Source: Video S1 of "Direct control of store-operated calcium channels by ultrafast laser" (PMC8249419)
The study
The authors briefly scan a very small area of a cell with a low-power femtosecond laser, without introducing any light-sensitive protein, and ask what this does to calcium in cultured cells, in mouse brain slices and in the living mouse brain.

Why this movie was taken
It is the brain-slice test. A fresh 300-µm-thick slice from the hippocampal area of a normal C57BL/6 mouse was loaded with the calcium dye Cal-520/AM (6 µM; green, brighter when calcium rises) and kept in a perfusion chamber. It was imaged on a two-photon confocal microscope (SP8, Leica). Neurons at about 150 µm depth were chosen at random, and one target neuron was scanned by the laser in a micro-region. That laser scan is a single frame inserted in the recording and may be visible as such. One panel, 512 by 512 pixels, 46 frames. The frame interval, the position of the target and the scale are not given for this file.

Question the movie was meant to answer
Does calcium signal change in the targeted neuron or in other cells in the field after the laser scan, and if so, when and where?

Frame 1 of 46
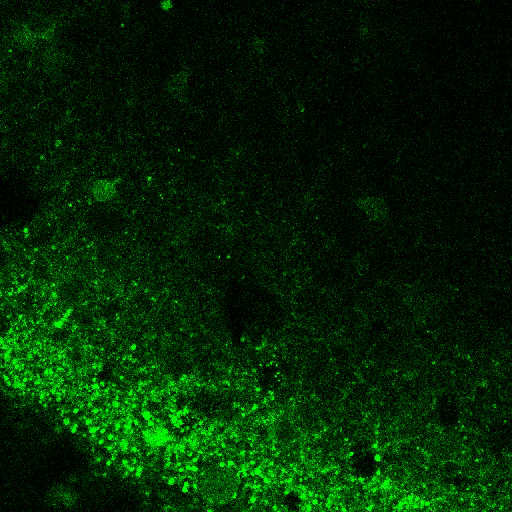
The system is a living piece of mouse hippocampus, in which neurons, glia and their interwoven processes keep much of their local wiring. Cells here have taken up Cal-520/AM, which their esterases trap in the cytosol, so both neurons and astrocytes can report calcium. In other work, resting neurons hold cytosolic calcium near 100 nM by pumping it out or into the ER. Spikes and synaptic input admit it through voltage-gated channels and NMDA receptors, and the ER can release more through IP3 and ryanodine receptors.

The experiment asks whether a brief femtosecond scan of a tiny part of one neuron breaks that balance without any light-sensitive protein, and whether neighbours respond, which could happen through synapses, gap junctions or released transmitter or ATP.

For now the tissue looks like a baseline. A few scattered, rounded cell bodies, probably neurons, glow only modestly, while a dense band of neuropil shines with bright puncta, probably cut or crossing processes and terminals. Dark gaps are likely unloaded somata or vessels. The band's brightness, and that of one intense soma-sized patch within it, may reflect heavy dye loading or damaged, calcium-laden cells rather than activity; a single frame cannot separate these. No laser scan is evident yet, and the target cannot be identified.

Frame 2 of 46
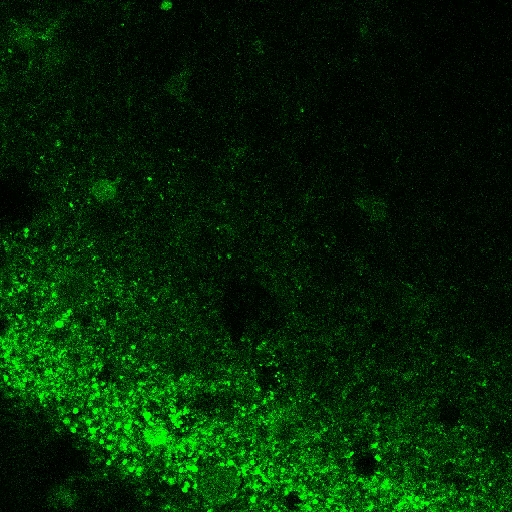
The slice stays at rest over this interval. The scattered cell bodies keep the same modest Cal-520 signal, so their calcium influx and extrusion appear balanced, with no soma showing a clear rise that would suggest a burst of spikes or store release. Small differences among the fine puncta of the neuropil are no larger than frame-to-frame noise or a slight shift in focus.

The brightest puncta and the intense soma-sized patch in the dense band persist in place. That slightly favours steady dye loading or chronically high calcium over brief transients, although two frames with an unknown interval cannot exclude a slow signal. No laser scan is evident, so this still serves as baseline for judging the target and its neighbours.

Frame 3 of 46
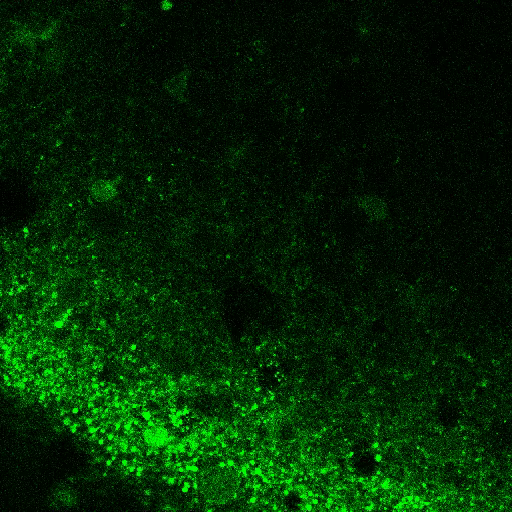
The slice is still at rest: no neuron or glial cell shows a calcium rise that stands clear of frame-to-frame flicker. The scattered cell bodies outside the dense band hold the same faint Cal-520 signal, so calcium entry and removal appear balanced at this sampling rate. Single spikes could still pass unseen, because they add little calcium to a soma and it is soon buffered and pumped out.

The intense soma in the band looks slightly fuller and rounder, but the fine puncta around it also shift in sharpness, so a small change in focal plane explains this better than calcium entry. Its persistent brightness still fits heavy dye loading or chronically raised calcium, perhaps in a stressed cell. With no laser scan evident, the target remains unidentified and this frame extends the baseline.

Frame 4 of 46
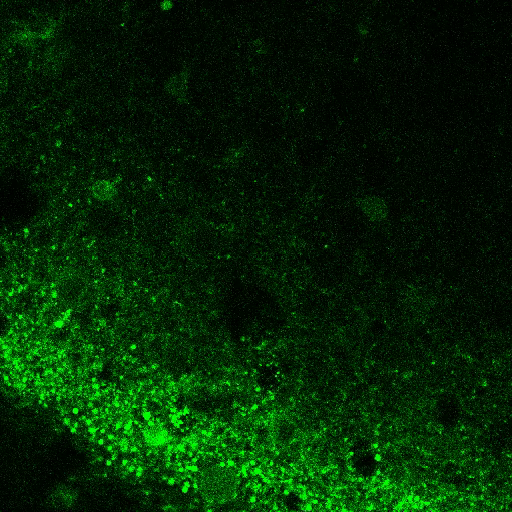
The slice remains at rest: no neuron or glial cell shows a Cal-520 rise that stands out from frame-to-frame flicker, and the isolated somata outside the dense band keep their faint, even signal. Calcium entry and clearance in these cells therefore still appear balanced, and no wave is moving between neighbours.

The intense soma in the band has lost some of the fuller outline it had in the last frame, while the puncta around it again change in sharpness. A calcium transient confined to this cell would not alter its neighbours' sharpness, so this supports a small focal shift. Its signal stays high throughout, as expected from heavy dye loading or chronically raised calcium, which these frames still cannot separate. No laser scan is evident, so this remains baseline.

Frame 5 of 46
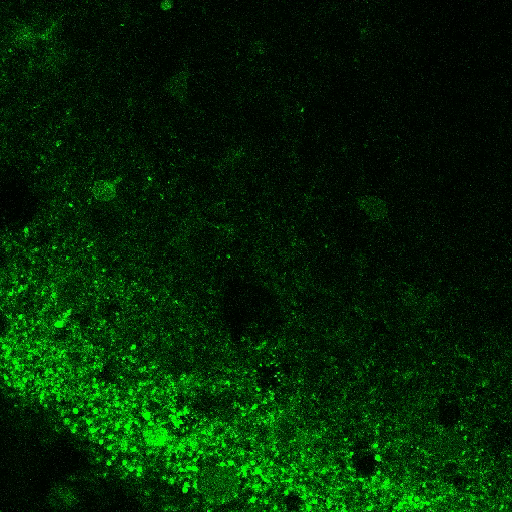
The slice remains at baseline, with no neuron or glial cell mounting a calcium rise that stands out from the flicker of earlier frames. The intense soma in the dense band looks fuller and rounder again, much as it did two frames ago. At the same time, a short process on one isolated soma and a faint cell outline with a thin process near the middle of the tissue become easier to see.

Cells this far apart sharpening together, with no spread from one to the next, fits the tissue moving slightly through the focal plane, perhaps under perfusion flow. Weak spontaneous calcium fluctuation in the intense soma is still possible, but its signal is already so high that a small rise would be hard to read. The other isolated somata hold their faint Cal-520 signal, so their resting calcium still appears balanced. No laser scan is evident, and no target can be named.

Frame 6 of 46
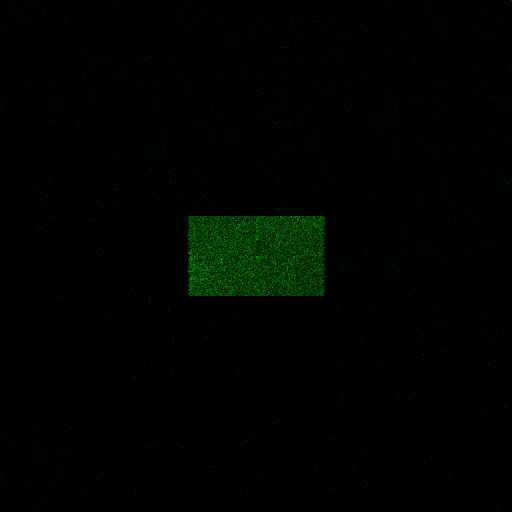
The laser stimulus reaches the tissue in this frame, which marks the end of the baseline. Light is delivered only inside a central rectangle, so the darkness elsewhere means the other cells are not being excited, not that they have lost calcium or dye.

The rectangle is several somata wide at the earlier scale, yet it shows even grain without the puncta and faint cell outline seen there before. The scan was therefore probably made at higher zoom on a small patch of one cell. That leaves its position on the earlier map uncertain, and the target unnamed.

Its signal cannot be read as a calcium rise, because the illumination and sampling differ. In the scanned patch, intense femtosecond pulses may generate reactive oxygen species, briefly permeabilise membrane, or trigger calcium release from the ER or entry from outside. This frame cannot separate these, and the next full-field frames must show whether any cell responds.

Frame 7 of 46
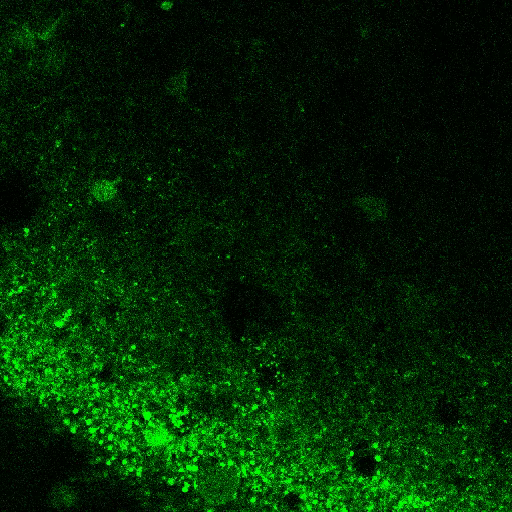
The isolated soma with the short process begins to raise its calcium in the first full-field view after the scan. Its Cal-520 signal is about a quarter above its baseline mean, clearly outside the roughly one-tenth scatter of frames 1–5, and the rise covers the whole soma. The other faint somata and the intense soma in the dense band stay near their earlier levels, so neither refocusing nor brighter illumination explains it. The return of the whole field confirms that the preceding darkness came from restricted illumination and not from lost calcium or dye.

No cell has burst, emptied its dye or flooded with calcium, which argues against gross membrane rupture but not against a small, resealing leak. A rise this modest suggests that entry or ER release has just started to exceed what buffers and pumps can absorb. It could still grow if ER release is amplified by calcium itself or store-operated entry opens. The timing makes this cell the best candidate for the target, although one faint frame cannot prove it and a spontaneous event remains possible.

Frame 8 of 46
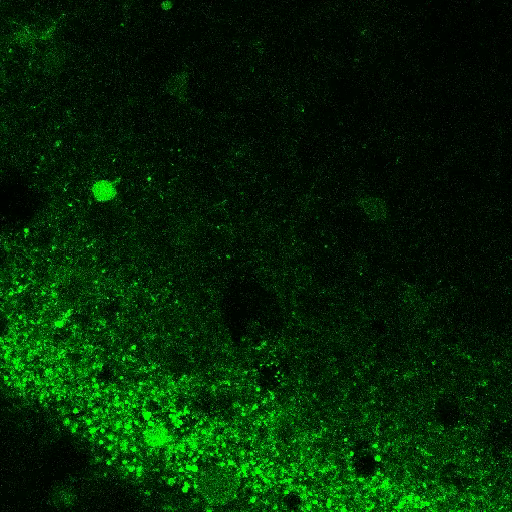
The neuron-like soma with the short process now mounts a strong calcium rise: after the modest increase in frame 7, its Cal-520 signal nearly doubles within one frame interval, to more than twice rest. Its outline and position hold while the other isolated somata, the intense soma in the dense band and the puncta stay much as they were, so a focal shift cannot explain it. This cell is therefore probably the laser target, although a spontaneous burst in an unscanned cell remains possible.

Calcium fills the whole soma almost evenly, probably including the nucleus, so a signal started in a micro-region would have had to spread or be amplified. A weak start followed by a much larger step fits a process that builds, such as ER release through IP3 or ryanodine receptors, store-operated entry, or depolarisation opening voltage-gated channels. In cultured osteoblast-like cells, focused femtosecond pulses also raised calcium at once in the irradiated cell [PMC2324012]. A small membrane leak could feed the rise here too, but the cell neither swells nor loses dye. No neighbour has joined in, so there is no sign of transmission yet.

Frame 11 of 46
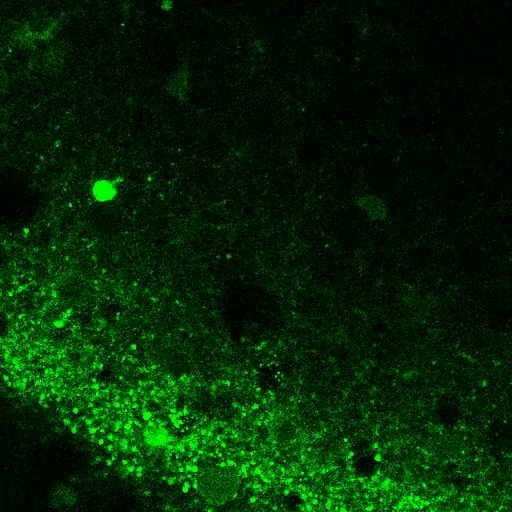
The responding neuron-like cell drives its calcium still higher and then holds it there. Its soma goes from grainy to uniformly saturated Cal-520 signal by frame 9 and stays so through frame 11. A slow further rise or the start of recovery would be hidden by this saturation. The short process beside the soma brightens by well over half in frame 9 and holds that level, so calcium has risen in it as well as in the soma.

A plateau over several frames means that entry or release is keeping pace with pumps and exchangers, or that clearance is overwhelmed. This fits ER release sustained by store-operated entry, prolonged depolarisation or a persistent small leak better than one brief spike burst, although the unknown frame interval limits that argument. The sharp, unswollen outline and retained dye still argue against gross rupture.

The other somata, the intense cell in the dense band and the neuropil show no matching rise. The response therefore remains confined to one cell, with no detectable synaptic, gap-junction or ATP-driven spread so far.

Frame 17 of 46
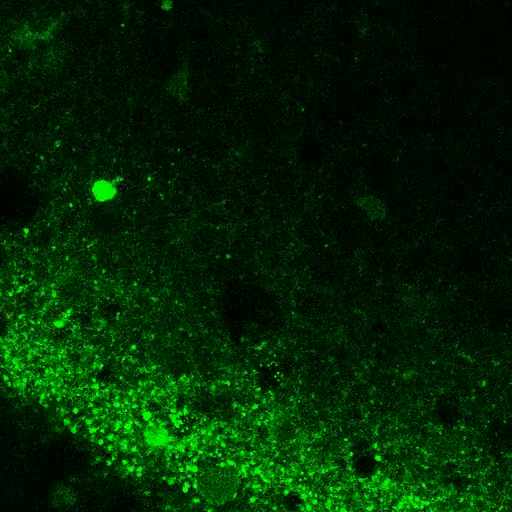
The responding neuron-like cell holds its calcium high across six more frames, with no other cell joining in. Its soma stays fully saturated to about frame 13 and then sits just below the ceiling by frame 17, so supply and removal are nearly matched or clearance is only beginning to gain. The short process has dimmed by roughly a tenth since frame 11, more than most puncta in the surrounding tissue. This could be the start of recovery, since a thin process has more membrane for extrusion per unit volume, but the change is still small.

The longer plateau further weakens a single brief spike burst, but does not separate store-operated entry, lasting depolarisation and a small leak. The soma keeps its size and dye, so gross lysis remains unlikely. The other somata and the dense neuropil stay level, so no delayed calcium wave or synaptic recruitment is detectable.

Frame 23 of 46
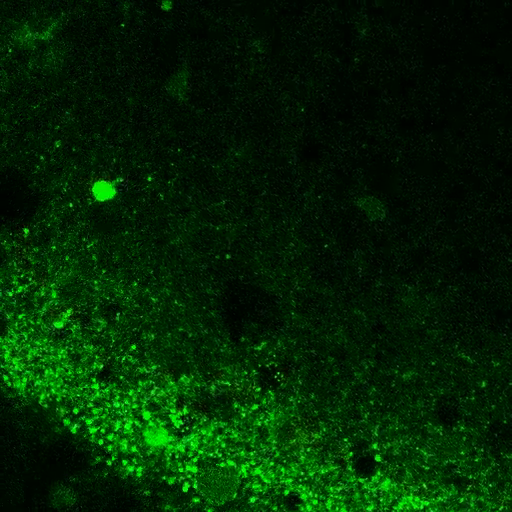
The responding neuron-like cell keeps its calcium high through frame 23, with its soma just below saturation and its outline unswollen. The short process beside it is now about a fifth dimmer than at frame 11, continuing the decline noticed at frame 17. Most puncta elsewhere have lost only about a twentieth, and the tissue has not shifted sideways, so a general loss of focus or bleaching is unlikely to explain all of it. Calcium may therefore be falling in this thin compartment, where membrane pumps and exchangers act on little cytosol. Whether it leads the soma is unclear, because the soma has also slipped slightly and compression near the dye's ceiling would hide a larger fall.

The plateau now spans about 15 frames without visible dye loss, which makes a large unsealed membrane tear still less likely. A small leak, continued entry and slow clearance all remain possible. The other somata, the intense cell in the dense band and the neuropil puncta nearly hold their levels, so the response still shows no detectable spread to neighbours.

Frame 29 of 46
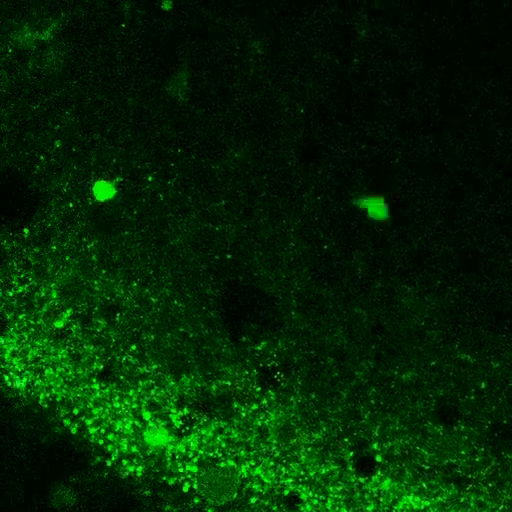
A second, isolated neuron-like cell now raises its calcium, so the response is no longer confined to one soma. It stays at its faint resting Cal-520 level through frame 27, nearly triples across its soma in frame 28 and reaches over four times rest in frame 29. Its upper pole, probably the base of a process, brightens too. Most other structures hold steady, which rules out a focal shift.

The first cell changes as well. It dims by about a seventh in frames 24–27, then climbs back near saturation in frames 28 and 29, just as the second cell rises. Renewed entry or release, or a shared input to both cells, could explain this coincidence, although chance is possible and image compression makes the dip's exact size uncertain.

The two cells lie about a dozen soma widths apart, and no loaded soma or neuropil between them lights up. That argues against a visible calcium wave passing from cell to cell. A direct axonal connection, or relay through unloaded cells, could skip the gap. However, the second rise starts about 20 frames after the first, while a synapse acts within milliseconds, so slow build-up of excitation, a diffusing messenger or spontaneous activity remain possible. A delayed direct laser effect is less likely but not excluded.

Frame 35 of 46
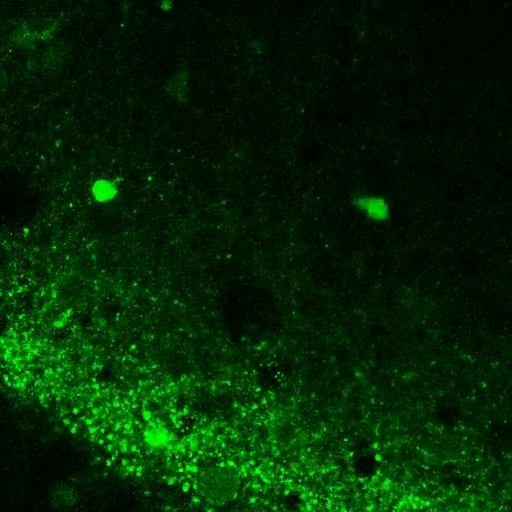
The second neuron-like cell holds its calcium high instead of firing one quick transient, but its plateau wavers. Its Cal-520 signal eases by about an eighth in frames 31–33, then steps back to nearly its frame 29 peak in frame 34 and stays there in frame 35, about four times rest. The upper pole stays raised, with no net fall since frame 29. The wavering suggests repeated firing or renewed entry or ER release rather than one synaptic event, although image compression may sharpen the steps. The first cell stays just below saturation, with its earlier dip fully reversed.

A third, small branched cell also responds. Its centre brightens abruptly in frame 30, by about a third, is further raised by frame 32, and the signal reaches one of its arms. Its shape makes it probably an astrocyte, a cell type that can show large, long-lasting calcium surges in slices [PMC387267]. It lies about seven soma widths from the second cell and twice as far from the first. It follows the second cell by two frames, which permits relay through transmitter or ATP but does not show it.

A patch of dense neuropil at the edge of the view also brightens by about a fifth in frames 33–35. A local shift in focus could cause this patch, and no continuous wave links it to the responding cells.

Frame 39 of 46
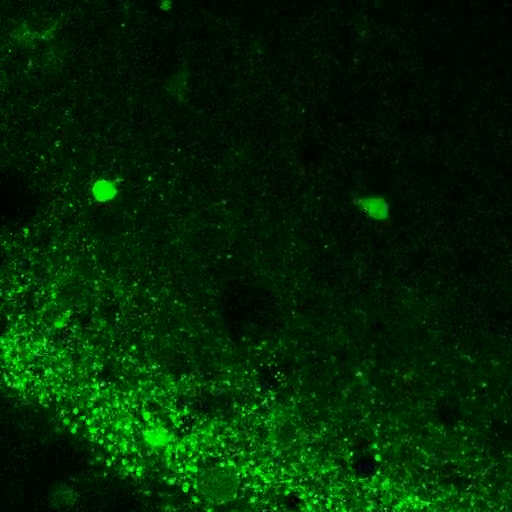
Both responding neuron-like cells keep their calcium raised, and the second loses about a tenth of its signal between frames 36 and 37. Its soma and upper pole fall together and then level off in frames 37–39, still about four times rest in the soma. Pumps and exchangers have therefore gained a little on entry or ER release without restoring balance. Tightly bound calcium on buffers, including Cal-520 itself, could also slow the fall.

The first cell remains near saturation more than 30 frames after its rise, with its outline and dye intact. It could be keeping a regulated plateau or failing to restore its balance, and signal near the ceiling hides which.

The small branched, probably astrocytic cell brightens again in frames 38 and 39, to over half above rest at its centre, while its arms also stand out. Calcium is therefore probably rising across one cell's processes, as astrocytes can do through IP3-driven ER release, though this movie does not report the source. The bright patch of neuropil at the edge of the view peaks around frame 37 and starts to subside. No other loaded soma rises, so the activity remains scattered and does not advance as a visible wave.

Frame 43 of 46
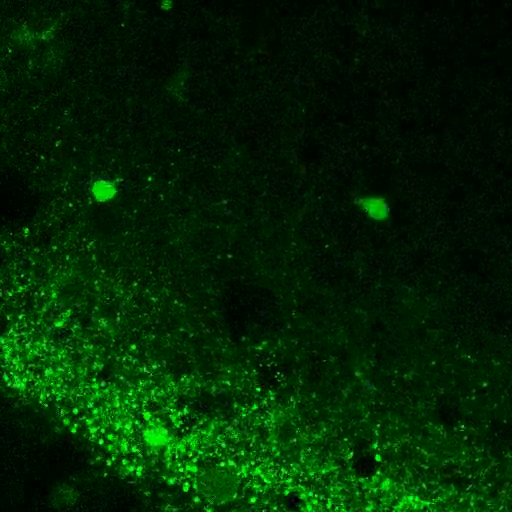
The first responding neuron-like cell starts to lose signal, which suggests that its calcium is coming down again after the brief dip before the second cell's rise. Its soma was near saturation at frame 39, but falls by about a tenth by frame 43 and shows faint internal unevenness. The second cell does not fall with it, so a general loss of excitation is a poor explanation, though local bleaching or a slight focal change could contribute. If the decline is real, pumps and exchangers are outpacing entry or release, which fits a slowly resolving calcium load better than a permanent leak. The soma keeps most of its signal, so rupture remains unlikely.

The second cell holds its plateau in both soma and upper pole, with no clear further fall since frame 39, so its supply and clearance appear nearly balanced.

The small branched, probably astrocytic cell begins to recover at its centre after frame 40, while one arm is at its brightest in frames 41–43. That order fits calcium moving or being released outward along the cell. The bright neuropil patch at the edge of the view has returned to or below its earlier level, and no other soma joins.

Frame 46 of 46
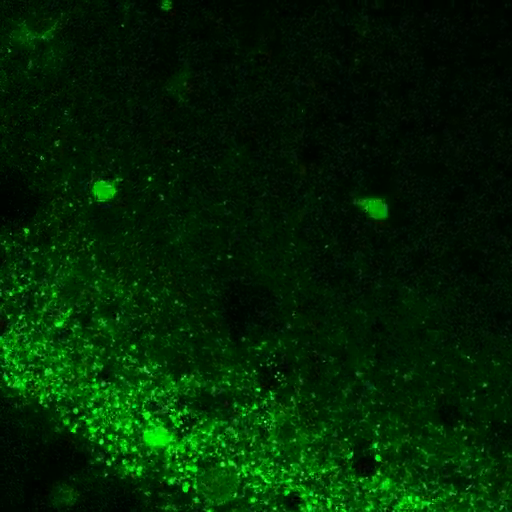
The first responding neuron-like cell loses more signal by frame 46, about a quarter below frame 39, which strengthens the case that it is clearing its calcium. The second cell's soma is also slightly dimmer, while its upper pole stays raised. Most neuropil fades much less and the intense soma in the dense band brightens a little, so bleaching alone is a poor explanation for the first cell's fall. A small local focal shift could still contribute, and image compression makes the soma's internal stripes unreliable.

The small branched, probably astrocytic cell fades almost back to rest at its centre, so its calcium rise was a transient of roughly 16 frames. It is the only one of the three responders that nearly recovers.

Neither neuron-like responder returns to rest before the movie ends: the first is still about twice its baseline and the second between three and four times. Their pumps and exchangers have at most begun to outpace calcium entry or release, and full recovery remains untested. The movie therefore shows a sustained rise in one cell from the first view after the scan, a much later rise in one distant cell, and then a transient in a branched cell, with no visible wave between them. Which cell was targeted, whether the first drove the others and where the calcium came from remain unresolved.

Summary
Neurons in a hippocampal slice keep resting cytosolic calcium low by balancing entry and store release against pumps and exchangers, and Cal-520 reports when that balance shifts. In frames 1–5 the loaded cells stayed at baseline, apart from one intense soma in the dense neuropil band that was bright from the start. The restricted laser scan appeared in frame 6. In frame 7 an isolated, neuron-like soma with a short process was already about a quarter above baseline. It more than doubled its resting signal in frame 8 and was saturated by frame 9. It stayed high without swelling or losing its dye, apart from a dip of about a seventh in frames 24–27 that reversed by frame 29, and fell by about a quarter between frames 39 and 46. A second isolated soma, about a dozen soma widths away, rose in frames 28–29 as the first cell recovered from its dip, then held a wavering plateau. A small branched, probably astrocytic cell rose in frame 30, peaked in frames 38–40 and had nearly recovered by frame 46. Neither neuron-like cell returned to rest. A patch of neuropil at the edge of the view brightened briefly, perhaps through focus, and no continuous wave linked the responders. The frame interval is unknown, so durations cannot be given in seconds.

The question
Yes, calcium changed after the scan, but the movie answers the question only partly. One cell began to rise in the first view after the scan (frame 7) and rose steeply in frame 8, so it is probably the target. The zoomed scan frame does not prove this. In the study's live-brain movie, a marked target also rose after a similar scan frame, which supports the reading. A second cell rose about 20 frames later (frames 28–29), and both remained raised at frame 46. A branched cell followed from frame 30 with a smaller transient. The other loaded somata showed no clear sustained response. The timing supports a laser-evoked rise in the first cell, although five baseline frames and no unscanned control cannot exclude spontaneous activity. Whether the first cell drove the others, and where the calcium came from, remain unresolved.

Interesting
1. The first cell held its calcium high for more than 30 frames while keeping its shape, and its dip in frames 24–27 reversed just as the second cell rose. This could mean store-operated entry, lasting depolarisation, a small leak or failing clearance, with a second bout of entry or a shared input in frames 28–29. I am confident of the persistence, moderately confident of the dip, and not of the cause. Calcium-free medium, store depletion, patch recording, a membrane-impermeant dye and a lower-affinity indicator would help separate these.

2. The second cell responded late and a branched, probably astrocytic cell followed within two frames, while a faint loaded soma closer to the first responder stayed quiet. This could reflect selective wiring, neuron-to-glia signalling, relay through unloaded cells or coincidence. The order is clear, but a causal link is uncertain. Repeated trials with sham scans, an astrocyte marker, paired recording, and blockers of spikes, glutamate receptors, gap junctions or ATP receptors would test it.

3. The first cell's short process dimmed by about a fifth between frames 11 and 23, more than most puncta elsewhere, while its soma slipped only just below saturation. Faster extrusion in a thin compartment could explain this. My confidence is moderate for the dimming and low for the process leading the soma, because near-saturation hides changes in the soma. Fast volumetric imaging with a calcium-insensitive reference dye, with and without inhibitors of calcium extrusion, would test it.

